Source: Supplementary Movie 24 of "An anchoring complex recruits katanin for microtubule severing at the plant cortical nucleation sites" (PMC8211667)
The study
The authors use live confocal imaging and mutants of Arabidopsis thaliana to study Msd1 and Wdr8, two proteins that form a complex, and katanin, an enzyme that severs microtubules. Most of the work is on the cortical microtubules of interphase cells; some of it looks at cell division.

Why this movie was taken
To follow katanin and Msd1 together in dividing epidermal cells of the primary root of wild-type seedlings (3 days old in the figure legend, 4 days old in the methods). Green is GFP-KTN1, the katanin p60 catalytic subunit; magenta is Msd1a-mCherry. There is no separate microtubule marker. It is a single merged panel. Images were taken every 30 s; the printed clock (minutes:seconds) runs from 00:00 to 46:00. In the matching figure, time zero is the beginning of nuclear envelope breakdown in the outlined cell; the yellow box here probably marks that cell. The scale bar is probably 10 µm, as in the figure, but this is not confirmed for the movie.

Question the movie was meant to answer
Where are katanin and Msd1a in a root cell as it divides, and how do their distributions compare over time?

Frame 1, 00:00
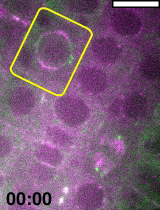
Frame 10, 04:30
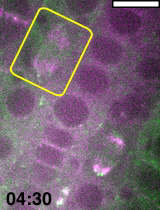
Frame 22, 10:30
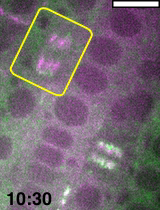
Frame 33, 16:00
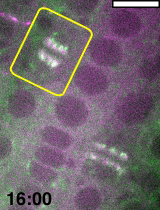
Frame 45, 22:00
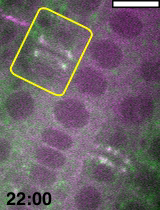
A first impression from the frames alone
KTN1 joins Msd1a abruptly in late anaphase, at the same stage in both cells. Seen: before late anaphase the polar masses are mainly Msd1a with little KTN1. Between about 04:30 and 06:30 in the lower cell, and 11:30 and 13:00 in the boxed cell, KTN1 becomes strong and overlaps Msd1a. The change takes one to two minutes while Msd1a is already in place. Known: mitotic exit changes phosphorylation of many microtubule-associated proteins. Inference: falling CDK activity or a newly loaded adaptor may license katanin binding, so Msd1a presence alone would not be enough to recruit it.

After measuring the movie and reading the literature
Microtubule cutter spreads over plant half-spindles in anaphase
In two of two dividing Arabidopsis root cells in this movie, the microtubule-cutting enzyme katanin spreads strongly over the two half-spindles within about two minutes in anaphase, roughly a minute after the protein Msd1a has risen there; the cause is untested.

Katanin cuts microtubules, and plant spindles have no centrosomes to place it. The first reader saw katanin (KTN1) join Msd1a suddenly in late anaphase in two root cells and suggested a mitotic-exit switch.

First, what could not be tested. No movie described in this paper follows division with a microtubule marker, altered CDK activity, or cord mutants. The cause is therefore open.

What is seen: in 2 of 2 timeable cells, Msd1a masses carry little KTN1, then much. The KTN1/Msd1a ratio goes from 0.2-0.3 to 0.9-1.0, and KTN1 takes about 1.5 min for its 10-90% rise. Reference regions drift by far less. KTN1's own brightest pixels rise at the same time.

Two corrections. Msd1a also rises first, and KTN1 follows by 0.8-1.0 min, only two frames, in 2 of 2 cells. And KTN1 already sits in polar puncta. The new event is the spread from foci over each half-spindle, near the inward collapse toward a phragmoplast.

That spread repeats in Movie 25 (wild type) and Movie 26 (wdr8), one cell each, with bright area rising in 2.1 and 2.3 min. But abruptness does not repeat by intensity: totals climb over 4.0 and about 5.6 min, and in wdr8 the peak does not rise. So the spread is 4 of 4 cells; a sharp intensity rise is 2 of 4.

At equal Msd1a, KTN1 is about two to four times higher after the event in 2 of 2 cells. This supports the narrow claim that Msd1a is not sufficient, with the caution that weak green may be colour mixing.

A cell-cycle-timed targeting change is my preferred reading, about 50%; phosphorylation is only one version, and a 2019 review says it had not been shown for plant katanin. The main rival, about 35%, is that KTN1 follows microtubule or minus-end density as the spindle compacts.

The source paper already says that Msd1a is broad in prophase and metaphase while katanin mostly accumulates after anaphase, unchanged in wdr8; Fig. 5 shows it. A later review calls spindle KTN1 minimal and phragmoplast KTN1 prominent. What remains is a measured time course and the Msd1a-then-KTN1 order, from two cells of one movie. The finding is real, but mostly published.

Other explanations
1. KTN1 follows density or overlap of microtubules or minus ends as the spindle compacts (about 35%). For: the spread accompanies the shape change in 4 of 4 cells; intensity rise is slow in 2 of 4; Msd1a rises just before. Against: equal Msd1a, different KTN1 in 2 of 2 cells, but Msd1a is not a microtubule marker. Needs a tubulin channel; cannot be tested here.
2. Focus (about 7%). For: the boxed metaphase spindle is weak in both channels and lacks the polar foci seen in Movie 25. Against: same order in both cells of one field at different times; Movies 25 and 26 average three z-slices.
3. Msd1a brings KTN1 in with a delay, as Msd1a precedes KTN1 in interphase (Supplementary Fig. 4 legend) (about 5%). Against: the spread persists in wdr8 (1 of 1 here) and the paper concludes no major role. Msd1a itself is not removed in wdr8; no msd1 division movie was opened.
4. Colour mixing or display scaling (about 3%). Against: GFP-only Movies 25 and 26 show the spread, and Fig. 5a shows it in split channels.

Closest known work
Nearest: PMC8211667 (source, opened). Same: katanin accumulates after anaphase, Msd1a is there earlier, wdr8 does not matter. Left as new: only the measured time course and the Msd1a-then-KTN1 order by about one minute (2 of 2 cells).
PMC9891169 (opened): review; GFP-KTN1 minimal on spindles, prominent on PPB and distal phragmoplast. No timing or Msd1a in passages read.
PMC10095862 (opened): review; mitotic katanin recruitment is 'distinct'; CORD4/5 target it to the distal phragmoplast, and it spreads over the phragmoplast in cord4 and cord5. No anaphase timing in passages read.
PMC6421500 (opened): plant katanin not shown to be phospho-regulated (2019); NPK1 module relocates as CDK falls in late anaphase; animal katanin excluded from spindles by phosphorylation.
PMC5443160 (opened): ktn1 mitotic dynamics with a tubulin marker; no katanin time course in passages read.
PMC7866812, PMC11112166 (opened): katanin mutants in division; no recruitment timing in passages read.
PMC11074315 (not opened, search result): alpha-Aurora relocates from spindle poles to phragmoplast; different protein.
Sasaki 2019 (CORD4/5) did not appear in my searches; known only through a check.

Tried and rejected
First threshold mask lost the Msd1a mass in many frames and its boxed region included the yellow line; replaced by a fixed 150-pixel mask in a polygon with no yellow pixels. KTN1-versus-Msd1a pole offset changed sign before anaphase (-8 to +12 px) and was not used. Total KTN1 intensity in wdr8 fitted poorly (t50 ±0.64 min) and was slower than area; it counts against a general abrupt rise. A further structure at the lower edge was already late and could not be timed. Not run: lag for each pole separately, and any test needing a tubulin, CDK, cord4 cord5 or msd1 division movie.

